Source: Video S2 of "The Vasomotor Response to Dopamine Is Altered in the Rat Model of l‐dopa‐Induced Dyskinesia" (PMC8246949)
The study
The authors lesion dopamine neurons on one side of the brain in female Sprague-Dawley rats with 6-OHDA, give L-dopa (2 mg/kg/day in the slice experiments) or saline for 22 days, sort treated rats by whether they develop dyskinesia, and examine their blood vessels.

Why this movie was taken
It is an example recording of one arteriole in an acute striatal brain slice, imaged label-free by Dodt gradient contrast (greyscale, no fluorescent marker). The edge of the vessel lumen lies beneath the smooth muscle layer. In the protocol, artificial cerebrospinal fluid is perfused for 2 min as baseline, then 500 nM dopamine. The matching figure uses dyskinetic animals, but the file does not name the animal, and no label marks when dopamine arrives. Single panel, 100 frames; printed clock 00:00 to 04:57 (read as min:s, about 3 s per frame). Scale bar 50 µm.

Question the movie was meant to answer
Does the diameter of the arteriole lumen change during the recording with dopamine perfusion and, if so, in which direction and when?

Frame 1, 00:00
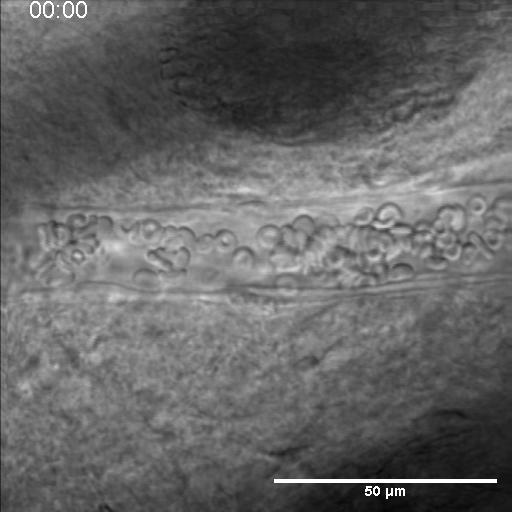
An arteriole crosses the striatal slice, cut off from the circulation but still embedded in the tissue that normally controls it. Its endothelium lines the lumen, and smooth muscle wraps around it. In life, calcium-driven shortening of that muscle narrows the lumen, while signals such as nitric oxide or rising cAMP relax it. Dopamine could act on receptors in the vessel wall, where in other preparations D1-like receptors favour dilation, or indirectly through nearby neurons and astrocytes. The experiment asks which way the wall moves when dopamine arrives, in a striatum that may have been remodelled by denervation and L-dopa.

By the protocol, the vessel should now be in its baseline period in artificial cerebrospinal fluid. The lumen is open, roughly 17–20 µm between its inner edges, with the thin, streaked wall running lengthwise on both sides. Red blood cells, some showing their biconcave centres, lie clustered inside and leave clear plasma or bath fluid along parts of the wall, so they do not fill the lumen. With no heart driving flow they may be stranded or drifting slowly, which one frame cannot tell. The muscle probably lacks pressure-induced tone, as arterioles in untreated mouse cortical slices do (PMC3410924), which would limit further dilation. The dark mass alongside is probably a myelinated fibre bundle. One frame cannot reveal tone or response.

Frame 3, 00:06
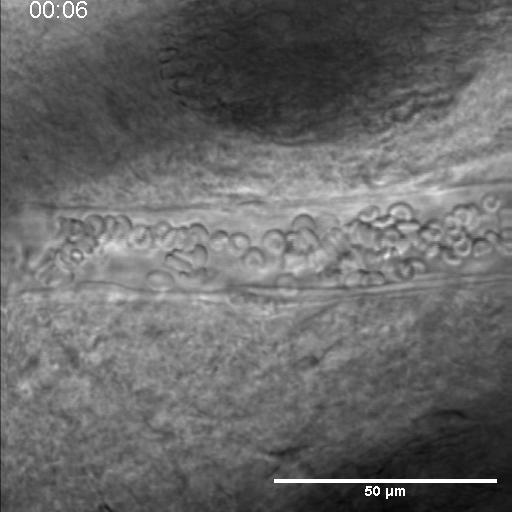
The arteriole's wall is holding still while fluid creeps through its lumen. Many red cells slide the same way along the vessel, about 2.5–4.5 µm in 6 s, and neighbouring cells largely keep their arrangement, so slow bulk flow is carrying them rather than random diffusion. That is under 1 µm/s, far below the millimetres per second typical of living brain arterioles. A few cells stay put while others pass, including a ring-shaped cell at the upstream end and a rounded one midway along, probably stuck to the endothelium or wedged against other cells.

Both inner wall edges keep their positions, so the smooth muscle is neither visibly shortening nor relaxing here. A small pressure difference between the cut ends, probably from the bath perfusion, could drive the drift; a diameter change outside the field is also possible. By the protocol this is still baseline, so the drift should not be read as a dopamine effect.

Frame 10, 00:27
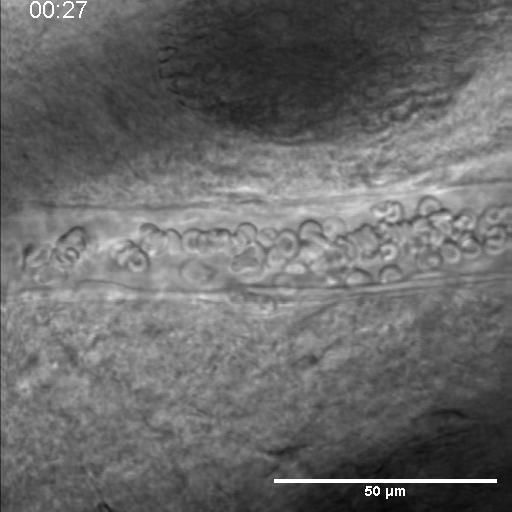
The arteriole's muscle is still holding its length, while the red cells inside are redistributed by slow flow. Both inner wall edges stay where they were, leaving the lumen about 18 µm wide in the upstream half, so there is no sign of spontaneous constriction or dilation in this early baseline window.

The cells keep moving in the same direction but at unequal speeds. An angular cell clump in the upstream half travels about 13 µm in 21 s (0.6 µm/s), whereas a conspicuous cell at the top of the downstream pack advances only about 6 µm. Upstream cells therefore close the gap behind the pack and leave clearer fluid behind them. Crowding and contact with the endothelium probably slow the pack. The rounded midway cell barely shifts, and of two neighbours near the lower wall, one stays while the other creeps ahead, consistent with local adhesion or drag. Since the wall is steady, this queueing does not indicate a change in vessel calibre.

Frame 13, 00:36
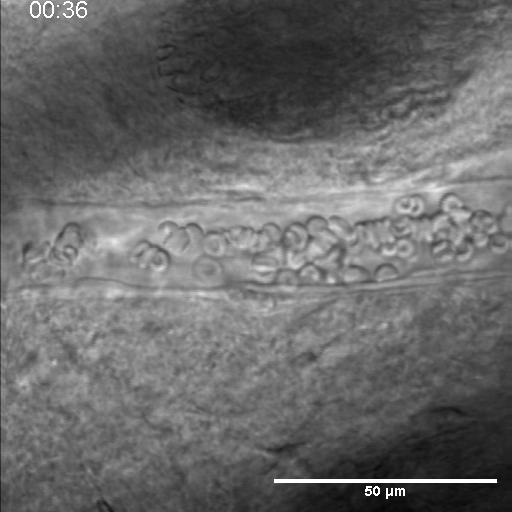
The arteriole stays at its baseline calibre while flow carries the red cell pack forward more evenly. Both inner wall edges shift slightly the same way, along with the surrounding tissue. This is the slice settling or drifting, not muscle shortening or relaxing, and the lumen width does not measurably change.

The queue seen earlier has loosened: the conspicuous cell at the top of the pack advances about 5 µm in 9 s (nearly 0.6 µm/s, about twice its earlier pace), roughly matching the upstream clump, while leading cells leave the field. Since calibre is steady, crowding probably eased downstream. Several cells are lined up edge-on like stacked coins, resembling rouleaux, which in blood form when shear is too low to separate cells.

Two dome-shaped cells against the lower wall and the upstream ring-shaped group stay anchored, probably by adhesion to the endothelium. A pale midway cell near the lower wall, which has been drifting at roughly 0.4 µm/s, moves another 2–3 µm and turns from oval to round, so it is carried by the flow rather than attached.

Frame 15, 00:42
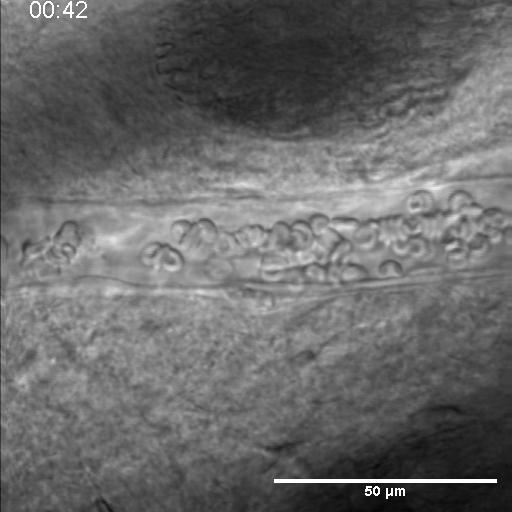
The arteriole holds its calibre as slow flow now shears the red cells past one another. Both inner wall edges shift slightly with the surrounding tissue, so the slice is drifting, and neither the width nor the shape of the lumen shows a contraction or relaxation of the muscle.

Cells in mid-lumen advance about 3 µm in 6 s (0.5 µm/s), while the conspicuous cell nearer the upper wall covers only about 2 µm. This lag fits the slower fluid expected near an endothelial surface. Just behind it, the rear member of a cell pair catches up and overlaps its partner.

One earlier reading needs correcting: the two dome-shaped cells are not both anchored. The downstream one creeps about 1 µm and becomes narrower while its neighbour stays, so its attachment is probably weak. The pale midway cell now moves about 2.5 µm and fades, probably leaving focus. The upstream ring-shaped group remains held. By the protocol this is still baseline.

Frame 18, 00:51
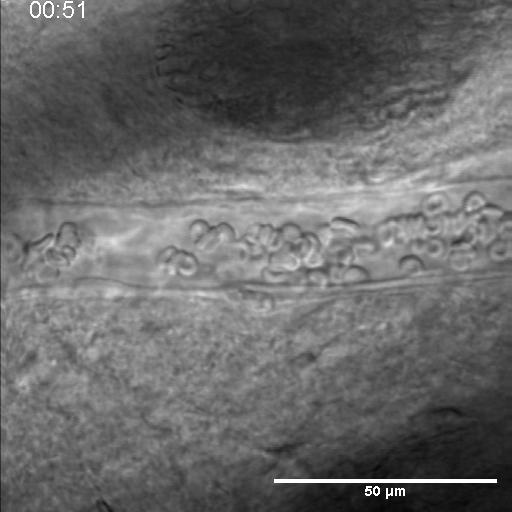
The arteriole still holds its baseline calibre while a local jam splits the red cell train. Both inner wall edges move together by under half a micron, with the tissue, so the lumen stays about 17 µm wide upstream and the muscle shows no active response.

In mid-lumen, a flattened cell tilts but barely advances, while the rouleaux-like stack ahead moves almost 5 µm in 9 s and opens a gap. Cells arriving from behind, at nearly 0.5 µm/s, bunch up and reorient against the stalled group, so local contact or adhesion, rather than a narrower vessel, probably holds it back.

The downstream dome-shaped cell has come free of its weak hold and travels about 4.5 µm along the lower wall, while its neighbour stays put. It slightly outpaces the conspicuous upper cell (about 3.5 µm), so the earlier explanation that wall proximity sets cell speed looks incomplete; adhesion, crowding and unseen depth probably matter too. Another cell enters behind the anchored upstream group, showing that flow continues.

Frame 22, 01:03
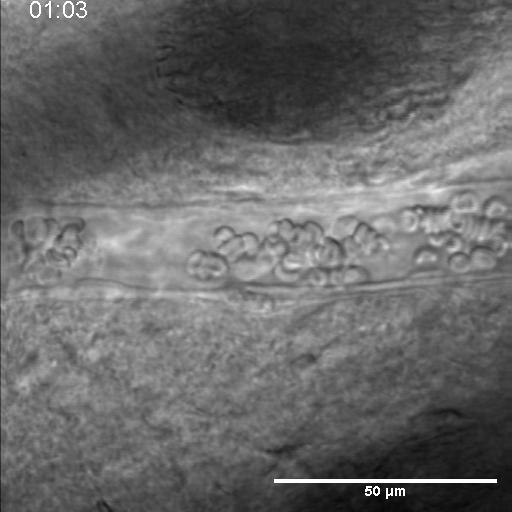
The arteriole keeps its baseline calibre while steady flow presses arriving red cells into the mid-lumen jam. Upstream, both inner wall edges shift together by less than half a micron and stay the same distance apart, so the muscle shows no contraction or relaxation.

The clump in the upstream half advances about 5–6 µm in 12 s, at its earlier speed, closing on the held-up cells. The flattened cell moves only about 1 µm but rotates from edge-on toward face-on, and its neighbours swing into a slanted stack. This cell is probably tethered or wedged yet free to pivot. Ahead of it, the rouleaux-like pack moves about 5 µm.

The detached dome-shaped cell lifts off the lower wall but advances only 3–4 µm, while its neighbour stays put, so leaving the wall did not speed it up. At the upstream end, an edge-on cell climbs over the anchored group and reaches its front edge, about 8–9 µm further on, while new arrivals follow behind it. The ring-shaped core is held, but it does not block the lumen. By the protocol, dopamine has not yet arrived.

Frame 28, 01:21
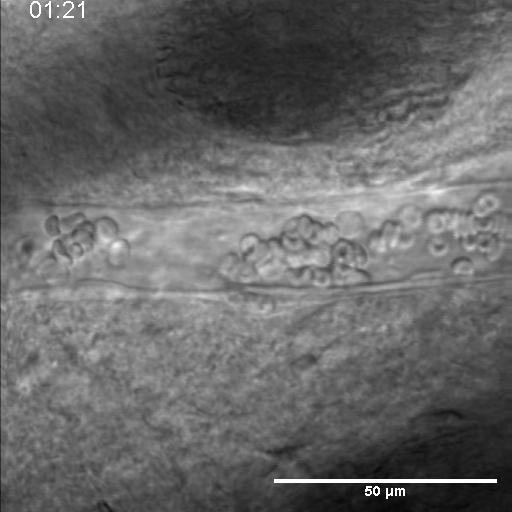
The arteriole keeps its calibre while cell contacts inside it release, so flow changes without any visible muscle response. The inner wall edges hold their positions and separation, leaving the lumen roughly 18 µm wide upstream. By the protocol, dopamine should not yet be present.

The slanted stack at the front of the mid-lumen jam breaks away and advances nearly 6 µm in 18 s, while a pale cell behind it near the upper wall rotates almost in place and a dome-shaped cell on the lower wall stays put. The jam is therefore a set of temporary contacts rather than a fixed plug, and cells behind it continue to close up.

Upstream, two cells pass along the upper side of the anchored group and come out at its front. One covers about 7 µm and tumbles from edge-on to face-on; the other covers about 13 µm (0.7 µm/s), close to the earlier flow speed. The ring-shaped core shifts only 1–2 µm, so flow passes over held cells instead of being stopped by them, and more arrivals follow the same route. Downstream, the detached dome-shaped cell turns its biconcave face into view but moves only about 3 µm, and another cell near the lower wall barely advances, probably through slow near-wall flow or weak adhesion.

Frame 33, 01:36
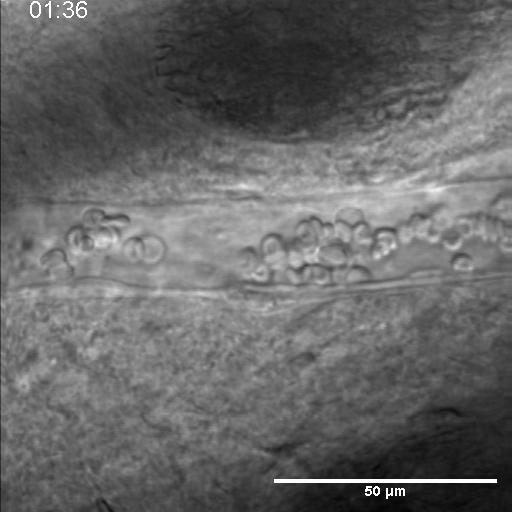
The arteriole shows no muscle response, but the cells held upstream begin to loosen. Both inner wall edges shift together by about half a micron, with the surrounding tissue, so the lumen stays about 17 µm wide there. The 2 min baseline has not ended.

Upstream, cells at the front and along the upper side travel roughly 7–9 µm in 15 s (about 0.5–0.6 µm/s), tumbling as they go. The core, including the ring-shaped cell that had hardly moved since the start, shifts only about 2–4 µm, and a cell below and behind it creeps forward by a similar distance. The hold is therefore giving way only partly, which fits weak adhesion or wedging rather than a fixed narrowing.

In mid-lumen, two cells at the front of the jam slip diagonally through the gap between the pale cell near the upper wall and the dome-shaped cell on the lower wall, both of which stay put. The leading one travels about 6 µm and joins the train ahead. Downstream, the once-detached cell drifts about 3 µm further and tucks in beneath the train, while the other cell near the lower wall stays at one spot as neighbours pass, probably stuck to the endothelium.

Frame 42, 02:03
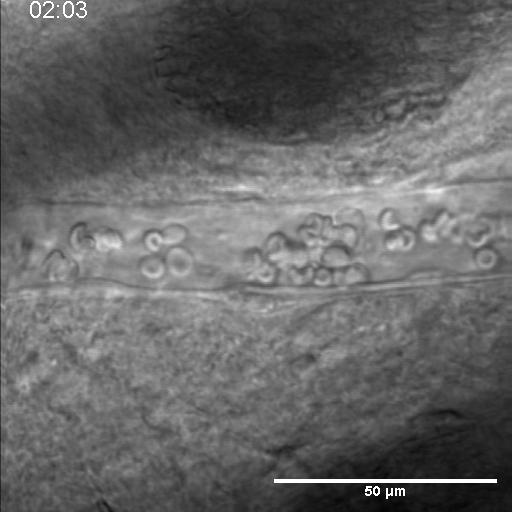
The arteriole still holds its calibre as the protocol's 2 min switch is reached, and the slow traffic inside it becomes more broken up. The lumen remains about 18–19 µm wide upstream, so the muscle shows neither contraction nor relaxation. This does not yet test dopamine, because the switch is unmarked and the drug must still wash in and penetrate the slice.

Upstream, two cells leave the upper side of the group and cover roughly 10 µm by 01:54, then slow sharply, while those just behind barely move. In mid-lumen, one cell breaks from the jam, tumbles and travels about 6 µm, leaving the pale and dome-shaped cells in place. The train ahead advances only 4–5 µm in 27 s, slower than before. This slowing began before 02:00, so weaker driving pressure or cell contacts probably explain it. The downstream cell held near the lower wall stays stuck until about 01:50, then turns face-on and moves off, gaining about 5 µm by 02:03. Its hold was therefore temporary, supporting weak adhesion.

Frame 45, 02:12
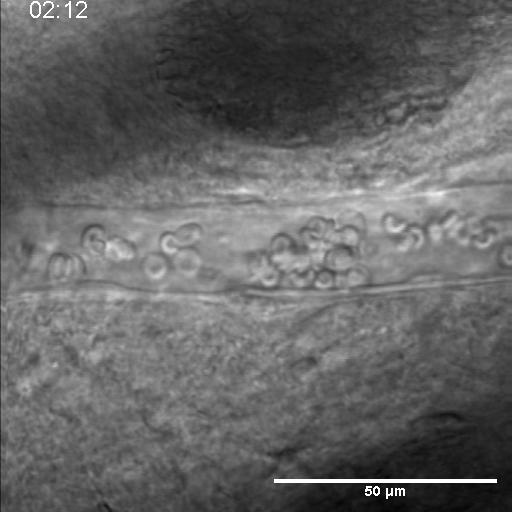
The arteriole still shows no response about 12 s after the protocol's dopamine switch. Both inner wall edges shift together by less than half a micron with the tissue, leaving the lumen about 18–19 µm wide upstream. Bath exchange and diffusion into the slice may not yet have delivered an effective dose, so steady calibre here says little about the vessel's sensitivity.

Flow is now very uneven between red cells. The cell just freed from the lower wall downstream runs clear along that side, about 5 µm in 9 s, mostly in the first 6 s, while the train above it advances only 1–2 µm. Fluid is therefore still moving, and contacts between cells or with the endothelium probably explain the train's slowing better than a general loss of driving pressure. Upstream, two cells nearer the upper wall gain about 3 µm while their lower neighbours gain 1 µm or so. The mid-lumen jam stays put, although one cell within it rotates toward face-on.

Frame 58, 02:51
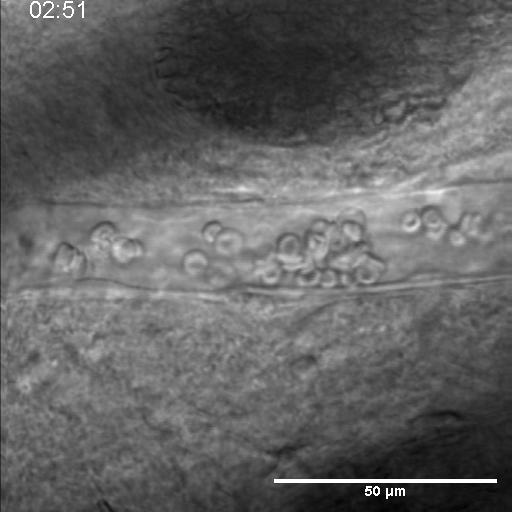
The arteriole's muscle still shows no response about 51 s after the scheduled dopamine switch. Both inner wall edges move together by less than half a micron, leaving the lumen about 17–18 µm wide upstream. Dopamine may now be reaching the tissue, but its arrival remains unmarked, so either delayed delivery or a slow or weak response would fit.

Flow slows further. Four upstream red cells pull away from their companions, yet cover only about 9 µm in 39 s (0.23 µm/s); the others gain 1–2 µm, and the downstream train moves just 4–5 µm. Slowing even among loosely spaced cells suggests that weaker driving pressure contributes, so the last note leaned too heavily on cell contacts. A calibre change outside the field is also possible.

The jam mostly holds, but a cell inside it turns edge-on and slides toward the lower front. In the last 6 s, the front cell on the lower wall advances about 2 µm, probably as its contacts loosen.

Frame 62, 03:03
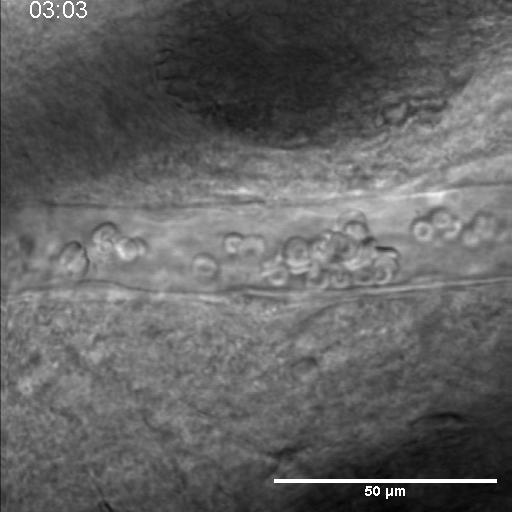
The arteriole's muscle remains unresponsive about 63 s after the scheduled dopamine switch, while flow inside it partly recovers. The inner wall edges shift only slightly with the tissue, so the lumen stays about 18 µm wide upstream. Dopamine exposure is more likely by now but still unmarked, so late delivery and weak sensitivity cannot be separated.

The two leading red cells of the upstream four travel about 5 µm in 12 s (0.4 µm/s), and the downstream train gains 2.5–3 µm, both faster than before. The earlier slowing was therefore not a steady run-down of driving pressure.

The mid-lumen jam now creeps forward, its rear and lower cells by roughly 2 µm. Its front lower cell gains over 3 µm, about half of it in the first 3 s, beneath an edge-on cell swinging toward the vessel axis. The pale cell near the upper wall stays put as others slide beneath it, so it is probably adherent while the rest are loosely held. The rearmost upstream group barely moves.

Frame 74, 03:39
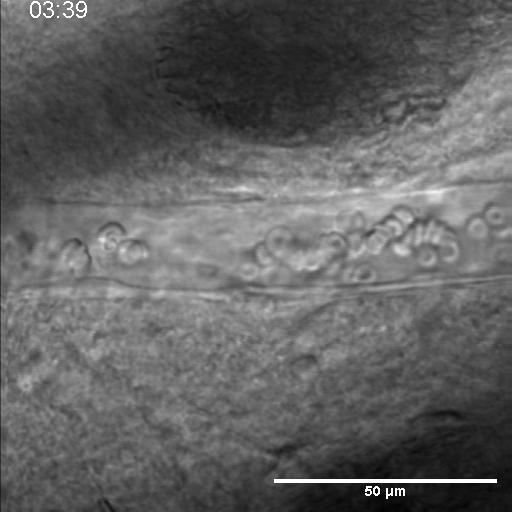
The arteriole still shows no visible muscle response 99 s after the scheduled dopamine switch, but the mid-lumen jam has let go. Both inner wall edges shift together by about half a micron with the tissue, leaving the lumen about 17–18 µm wide upstream, so release did not require local dilation. Unmarked drug arrival still leaves late delivery or a weak response possible.

The jam's front advances only about 1 µm in the first 6 s, then holds near 0.4 µm/s, covering about 14 µm overall. The train ahead gains about 12–13 µm, so the freed cells now travel nearly with the flow. As they leave, several turn edge-on and form an arched, rouleaux-like stack; low shear probably lets them stay together. A dark-rimmed cell slides about 10 µm past the pale cell near the upper wall, which stays put, strengthening the case for adhesion. The rearmost upstream group gains only about 1 µm, so trapping persists there.

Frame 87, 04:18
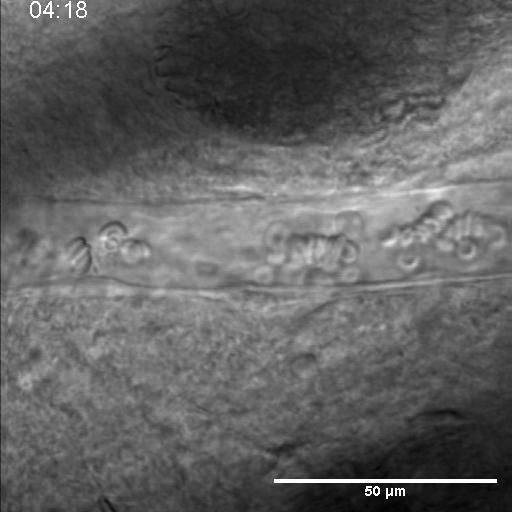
The arteriole still shows no visible muscle response 138 s after the scheduled dopamine switch, while its red cells separate into a drifting train and a newly stalled group. Both inner wall edges shift together by under half a micron with the tissue, leaving the lumen about 17–18 µm wide upstream. Delayed delivery becomes a less likely explanation than a weak or absent response, but arrival remains unmarked.

The leading train covers about 9 µm in 39 s (0.23 µm/s), down from 0.4 µm/s, keeping its arched stack. Behind it, a dark-rimmed cell advances only about 3 µm and nearly stops, and followers close up into a rouleaux-like stack. The last note's release was therefore only partial. Two pale cells on the upper side stay put, as does one by the lower wall, whose neighbour tumbles free and travels about 10 µm. Adhesion or contact probably re-formed the jam, since calibre is steady. The upstream group remains trapped, although one cluster turns edge-on.

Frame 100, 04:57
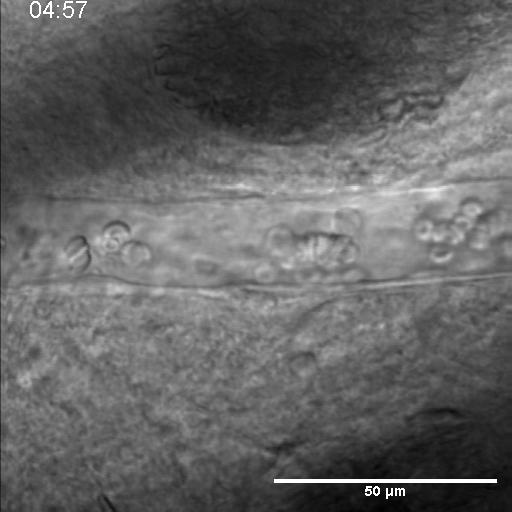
The arteriole ends the recording, 177 s after the scheduled dopamine switch, without a visible muscle response. The lumen remains about 18 µm wide upstream. Its edges have separated by only about 0.2 µm (roughly 1%) since the start, mostly before the switch and by less than 0.1 µm on average after it. Such a creep, with no step at the switch, fits slow settling or a slight focus change better than dilation. Even a half-micron response within this time is therefore unlikely, though a later one could be missed: in mouse cortical slices, another stimulus took about 4 min to give maximal constriction and 17 min to give peak dilation (reported in PMC3410924). If dopamine arrived on schedule, the vessel responded weakly, slowly or not at all. Low resting tone could hide a dilator signal, and without a constrictor test the movie cannot show how responsive the muscle still was.

Inside, the leading train covers about 7 µm in 39 s, roughly 2 µm of it in the first 6 s, and its rear cells turn from edge-on toward face-on as their arched stack loosens. The re-formed jam behind stays almost fixed and more tightly stacked, so the clear gap between them roughly doubles. The upstream group is also held. Flow past stationary cells supports adhesion or wedging, while the slowing train suggests that weak driving pressure contributes too.

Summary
An arteriole sets its calibre by shortening or relaxing the smooth muscle around its endothelium. In this slice it has lost arterial pressure, so its tone is probably low, as in other slice arterioles (PMC3410924). The lumen is about 17–19 µm wide upstream, depending on where it is measured, and stays so from 00:00 to 04:57. The wall shifts together with the surrounding tissue in repeated steps of up to about 1 µm, before and after 02:00.

What changes is the red cell traffic. Early on, slow bulk flow carries cells at about 0.5–0.6 µm/s, probably driven by a small pressure difference between the cut ends. Between 00:51 and 01:21 some cells jam in mid-lumen, while upstream arrivals slide over a held group whose core loosens only partly by 01:36. The train slows before the scheduled switch at 02:00, falling to about 0.1 µm/s between 02:12 and 02:51. It recovers to 0.4 µm/s as the jam lets go (03:03–03:39), then slows again as the jam re-forms by 04:18. Cells leave faster than they arrive, so the lumen is much emptier at 04:57. Temporary adhesion, wedging and weak driving pressure probably explain this stop-and-go flow.

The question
The arteriole shows no clear dilation or constriction. Its inner edges separate very slowly, by about 0.1 µm at 00:42, 0.15 µm just before 02:00 and 0.2 µm (roughly 1%) by 04:57. Most of this creep precedes the scheduled dopamine, no step follows the switch, and the average change after 02:00 is below 0.1 µm. It cannot be separated from tissue or focus shift. A half-micron response within the recording is unlikely.

The movie answers the calibre question fairly clearly but the dopamine question only partly. Drug arrival is unmarked, the animal is unnamed, and no constrictor or dilator tests the muscle. Slice arterioles can take minutes to respond: for another stimulus, maximal constriction came at about 4 min and peak dilation at about 17 min (reported in PMC3410924). Later responses, and changes outside the field, could therefore be missed.

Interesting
First, some red cells stay at fixed sites while others pass, notably a pale cell near the upper wall from 01:03 to 04:57. Another sits near the lower wall downstream from about 01:03 until 01:50, then leaves. The endothelium may have sticky patches there, from injury, inflammation or loss of its sugar coat. The holding is clear; adhesion is only probable. Labelling the glycocalyx and adhesion molecules, then raising flow, would separate it from wedging.

Second, cell speed falls, recovers and falls again at steady local calibre. Driving pressure, jams or vessels outside the field may control it, including pericyte-bearing capillaries. The change is clear, its cause uncertain, and dopamine did not start the first slowing, if it was given on schedule. Tracer beads, a wider field and vehicle-only perfusion would test these causes.

Third, red cells form coin-like stacks that loosen and re-form, most tightly in the jam at 04:57. Plasma proteins such as fibrinogen induce rouleaux (PMC5554189), and rat cells are generally thought to aggregate weakly, so either plasma remains or crowding packs them. I am moderately sure of the stacking, not its cause. Flushing the lumen with protein-free solution or adding fibrinogen would distinguish them.

